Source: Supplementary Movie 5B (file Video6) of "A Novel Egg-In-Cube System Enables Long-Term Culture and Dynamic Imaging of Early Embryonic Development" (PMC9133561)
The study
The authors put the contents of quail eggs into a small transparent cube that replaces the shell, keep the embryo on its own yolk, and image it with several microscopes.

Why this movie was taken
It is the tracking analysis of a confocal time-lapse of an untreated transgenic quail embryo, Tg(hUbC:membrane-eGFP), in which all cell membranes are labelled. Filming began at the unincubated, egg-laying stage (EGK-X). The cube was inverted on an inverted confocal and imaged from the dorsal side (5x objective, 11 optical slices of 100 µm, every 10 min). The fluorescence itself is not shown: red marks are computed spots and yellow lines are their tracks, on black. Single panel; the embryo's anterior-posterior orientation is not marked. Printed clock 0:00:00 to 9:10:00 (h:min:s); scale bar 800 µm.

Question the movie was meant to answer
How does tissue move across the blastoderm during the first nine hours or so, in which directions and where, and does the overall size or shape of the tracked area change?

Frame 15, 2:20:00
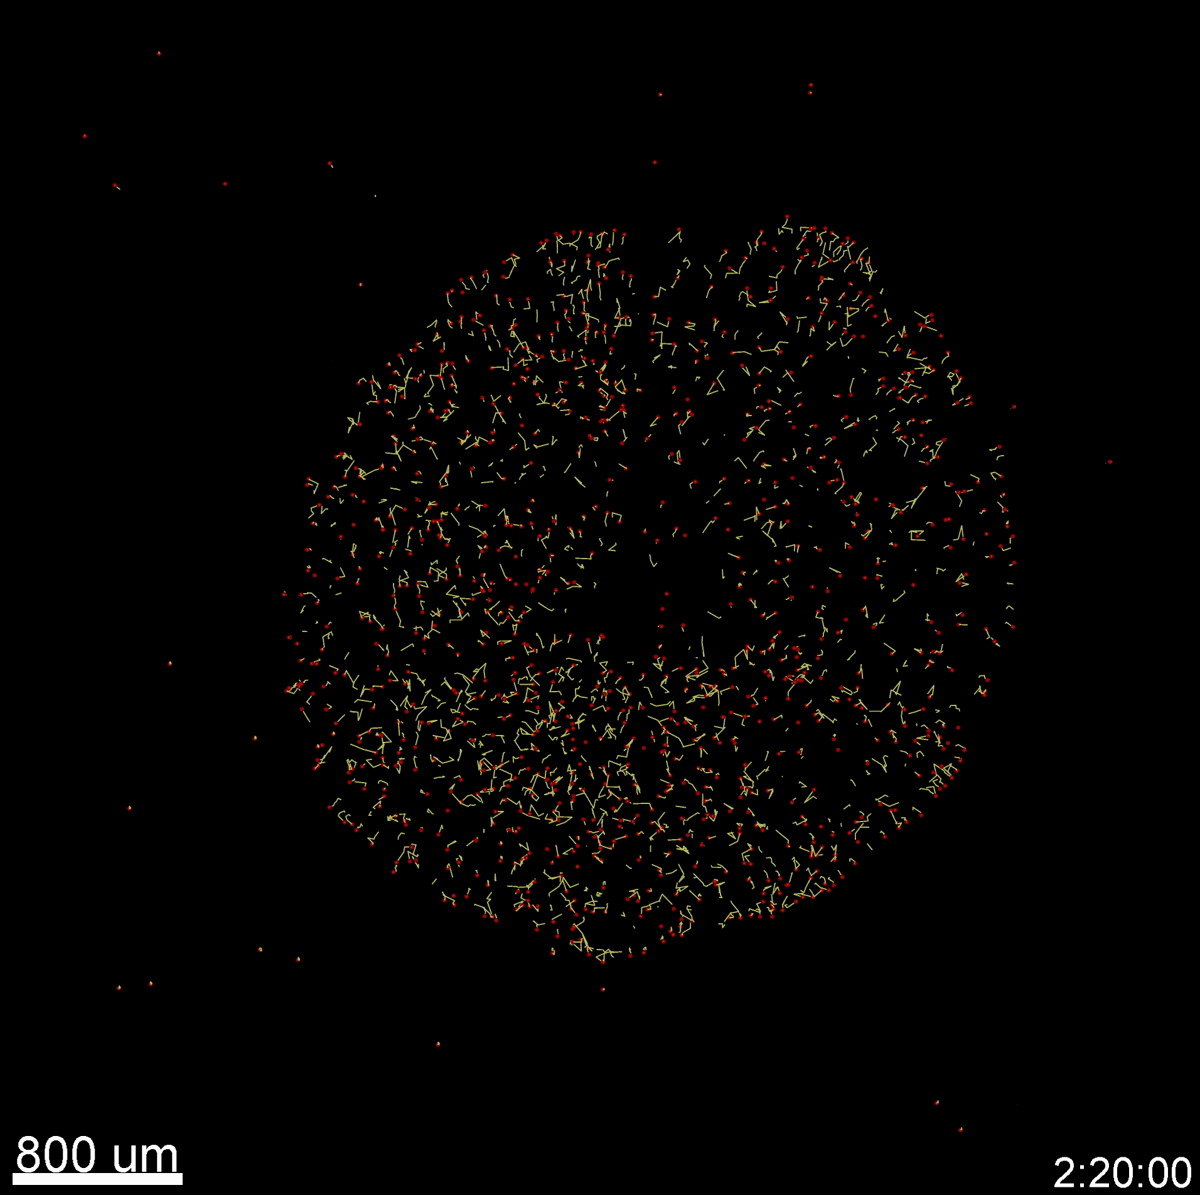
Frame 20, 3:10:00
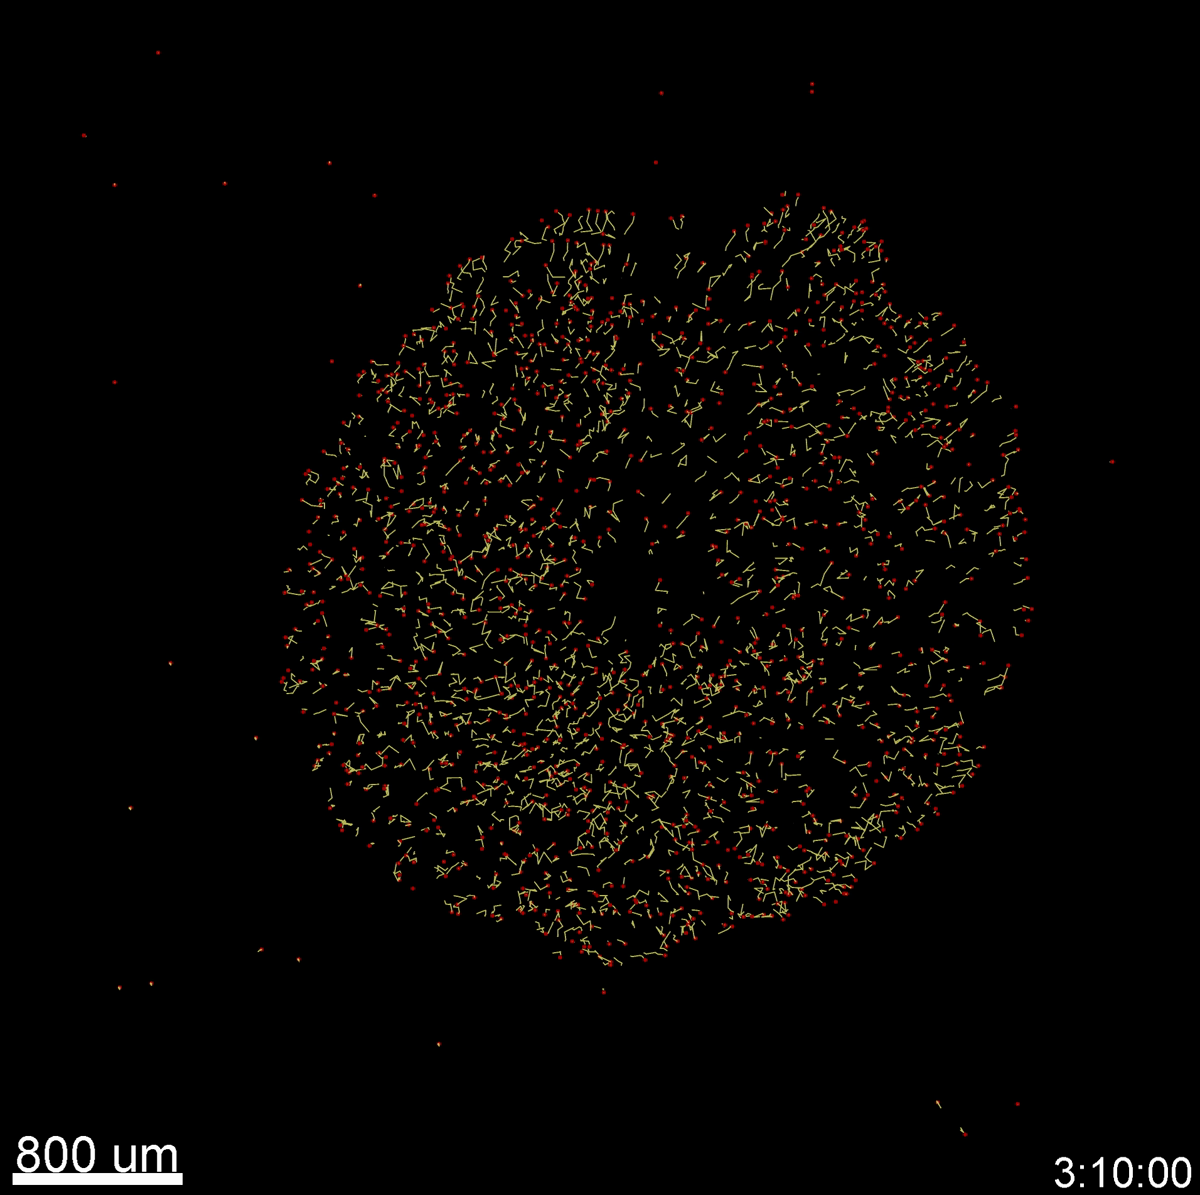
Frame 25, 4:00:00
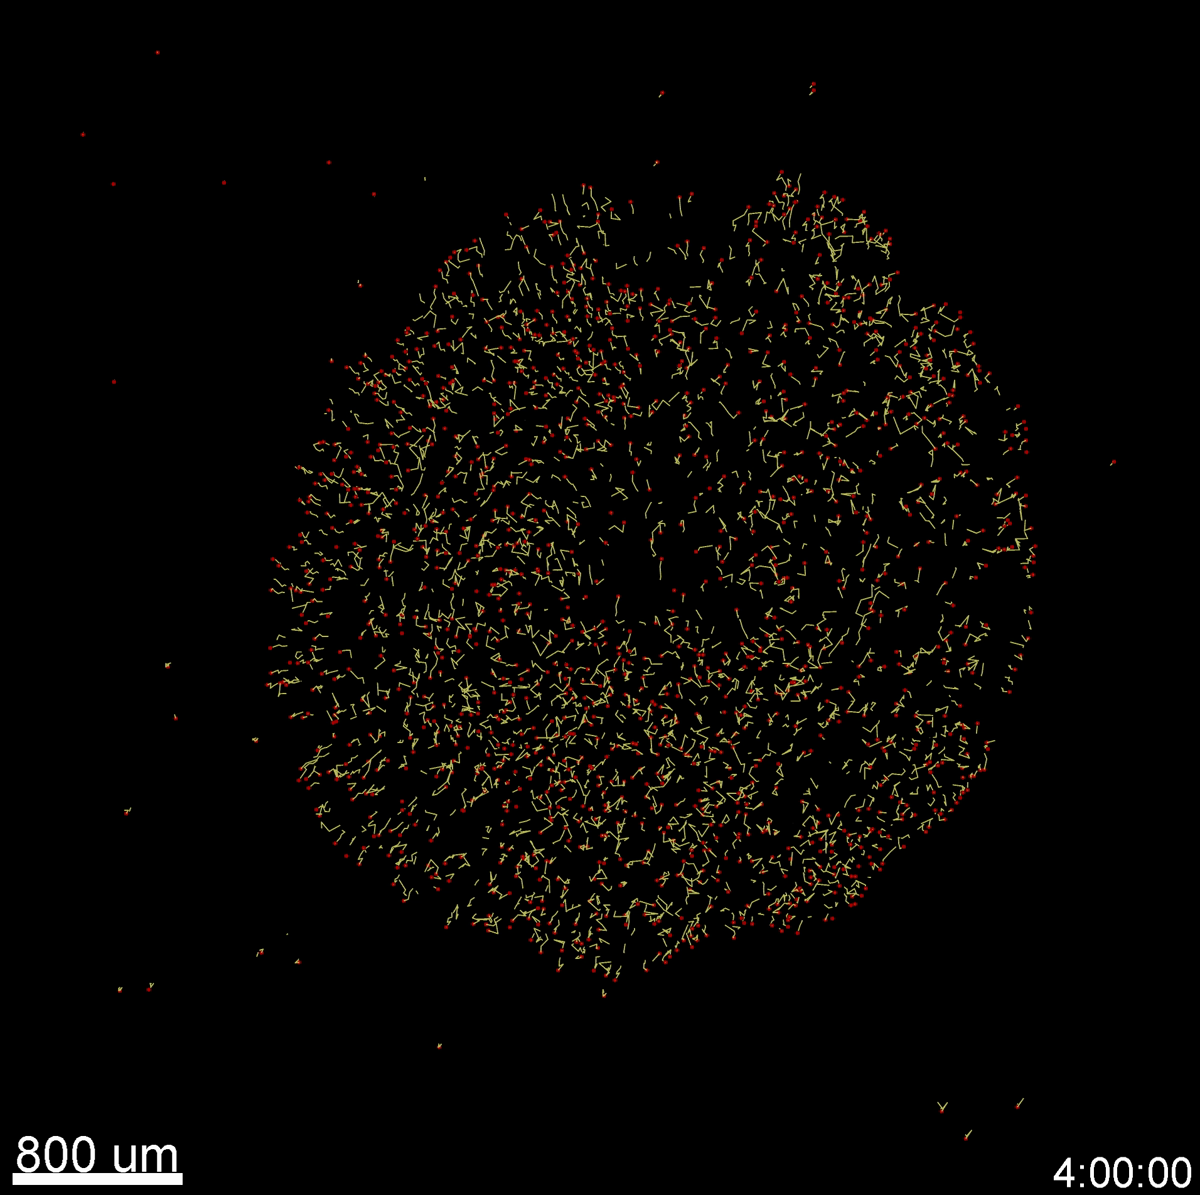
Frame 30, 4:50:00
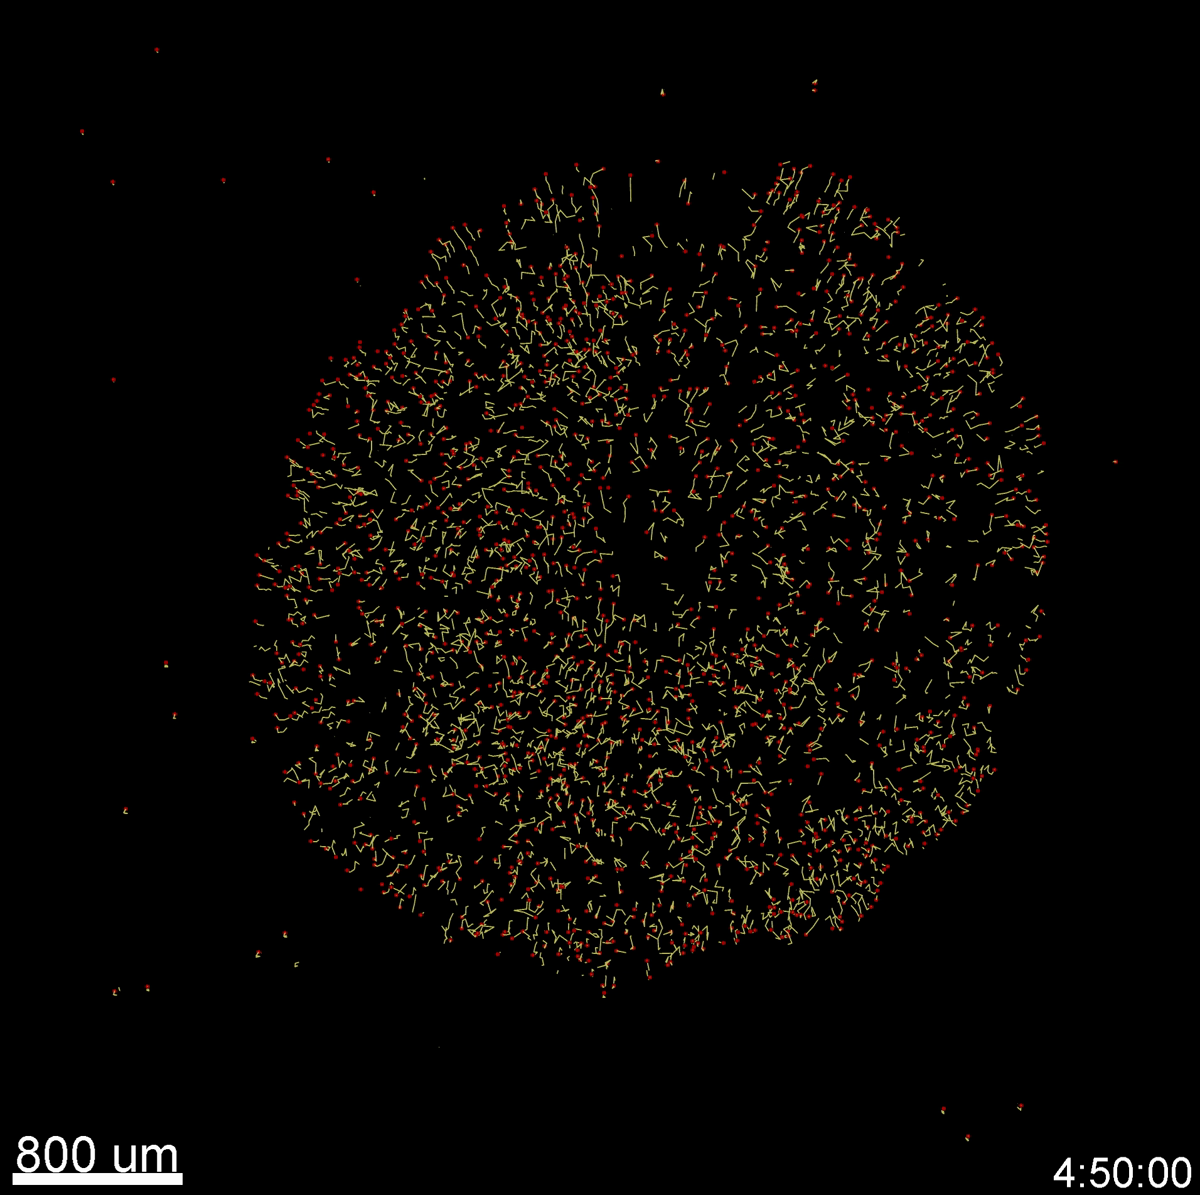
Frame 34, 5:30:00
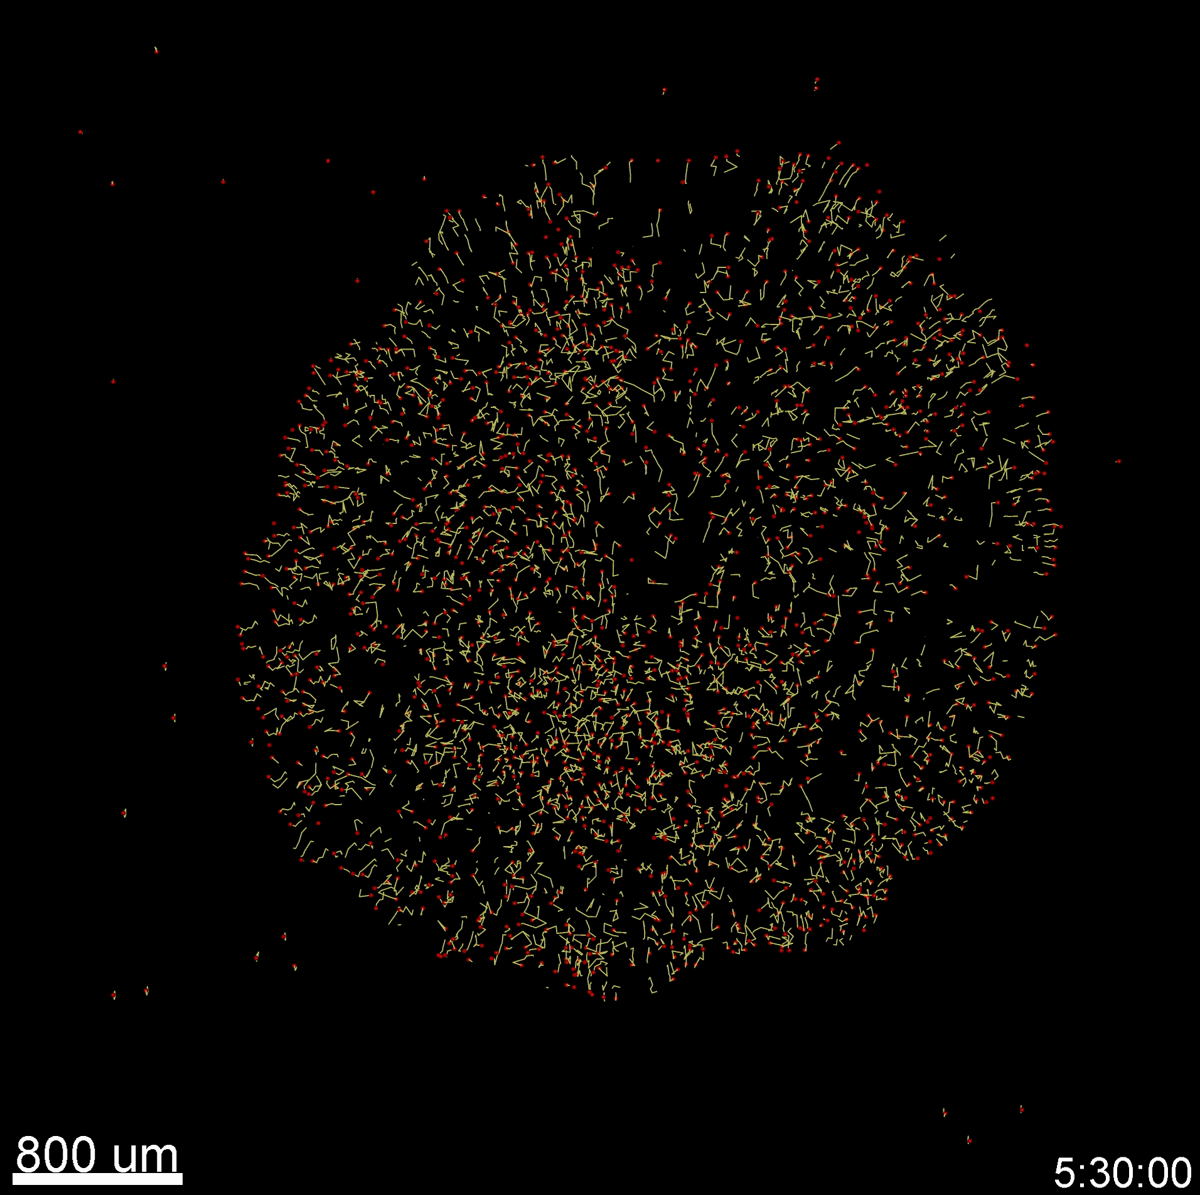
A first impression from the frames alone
Paired streak-type flow starts within about 3-4 h of laying stage, perhaps with one arm becoming coherent first. Midline tissue drifts toward the leading margin by 3:10, and return streams are present by 4:00. Between 3:40 and 4:20 some long, smooth, curved tracks can be picked out by eye in the slip-side half, where the return arm runs; the other half looks more jumbled. Vortex flows before the streak are well known in birds. Their start this soon after EGK-X, on intact yolk, is less often documented. A one-sided start would suggest that posterior contraction begins unevenly or that the other side is poorly tracked. The first slip has already left the track history by 3:40, so it does not explain these arcs.

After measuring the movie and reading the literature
Twin swirls start early and grow together
In one quail embryo filmed from egg-laying, the two mirror-image tissue swirls that come before the primitive streak are measurable within the first hour and strengthen together on both sides; a right-first start is not seen, and a local image jump disturbs the right side in the very frames that suggested it.

Two tests the claim needs could not be done: velocimetry on this embryo's raw fluorescence, which was not offered, and a repeat in a second embryo, because the interior of Movie 2 could not be tracked after 2 h. What follows is one embryo, from computed spots.

Before the primitive streak, the avian epiblast turns as two mirror-image swirls that meet posteriorly and run forward along the midline, the polonaise movements (established knowledge). The first reader saw this by 3-4 h and suspected that the slip-side arm organised first.

The paired flow is real. I fitted a smooth displacement field to all spot pairs rather than the drawn tracks. Opposite rotation on the two sides is present in 14 of 14 blocks. It rises from 0.22 and 0.30 in the first 40 min to 1.33 and 1.41 (1e-3/min) near 5.5-6 h, against 0.00+-0.04 for a synthetic sheet that only expands. The midline jet is negligible in hour one (0.03 um/min), clear by 1-2 h (0.25) and reaches 1.38. Its direction fits the streak the paper shows at 9 h in this embryo.

One arm first is not supported. With disc rotation removed, the sides stay within an asymmetry of 0.07 from frames 5 to 37, and within 0.01 in frames 21-29. This meets the reader's own condition for refutation. My earlier impression of a left lead at 1.5-3.5 h was uncorrected rotation and is withdrawn. Against symmetry, the right is ahead in frames 1-5, when flow is weakest, and slightly in 6 of the last 7 blocks.

In the reader's window the right flank is the worst matched: 10-19% of spots fit the field, against 29-33% on the left, in 3 of 3 steps. The right posterior quadrant jumps about 60 um out at frames 23-24 and back at 24-25. That this is a tile fault, and that it made the tracks the reader noticed, are inferences. The paper warns of sloshing and stitching errors, but some long right tracks predate the jump, and a quadrant fit did not recover the whole return.

The source paper already reports polonaise movement from 30 min in this embryo, on both sides. Asai and colleagues measured near-symmetric early flow in four chick embryos, with late right dominance. What is left is hour-by-hour numbers for one quail embryo on its yolk, and a warning about frames 23-26. What drives the flow was not tested.

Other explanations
1. Right arm truly starts first: about 5%. For: right ahead in frames 1-5 (0.30 against 0.22, 1 of 14 blocks at that size); right 1.42 against left 1.11 in one fit over the disturbed frames. Against: level from frame 5 to 37, including the reader's window.

2. Image-left leads at 1.5-3.5 h: about 5%. For: uncorrected blocks gave asymmetry 0.25 and 0.11, and quadrant-corrected ones 0.09-0.19, with 0.40 in one window that spans only half the jump. Against: with disc rotation removed these become 0.01 and 0.03, within the method's own bias of 0.03-0.08. Net rotation and left-right imbalance cannot be fully separated in one disc.

3. Slight late image-right excess (about 7-9 h): about 25% real. For: last three blocks -0.07, -0.07, -0.08, opposite to the method bias. Against: small, n=1, image handedness unconfirmed, fewer spots late.

4. Flow is only an artefact of linking or slip: under 3%. All spot pairs were used, not Imaris links; flow precedes the slip and lasts for hours; zero-curl control is flat.

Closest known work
PMC9133561 (source; opened): same embryo, polonaise initiation at 30 min. Not quantified, no left-right timing. Nearest.

PMC11831138 (Asai 2025, PNAS; opened): PIV in four control chick embryos isolated at stages X-XII, New culture. Vortices unsteady at 0-2 h, fully formed from 4 h, speed near symmetric at about 2-7 h; Table 1 initial dominance left in 3 of 4, end dominance right in 4 of 4. Same: timing and near symmetry. Differs: chick, off the yolk, time zero is start of movement; I find no early left lead.

PMC11087055 (Asai 2024, eLife; passages opened): chick bilateral flow starts before the streak and can persist without normal streak extension.

PMC11424473 (Nature 2024; passages opened): memGFP quail flow by PIV from stage XI on a semi-solid medium, not on yolk.

PMC2868022 (abstract in search only): modelling of streak vortex flows.

Left as new: only the hour-by-hour numbers for one quail embryo on its yolk, and the local image jump.

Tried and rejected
An early image-left lead, held in my first draft: removed, because it came from uncorrected disc rotation (26 against 40). Global displacement peaks: contrast falls as flow becomes non-uniform. Mirrored-next-frame null: unstable, replaced by synthetic controls on real spots. Yellow-track shape and order: does not rank the flanks. Quadrant offsets: seam position assumed, out-jump seeded, return not recovered, rotation left in; not used for left-right claims. Movie 2 image correlation, two settings: interior not trackable after 2 h.

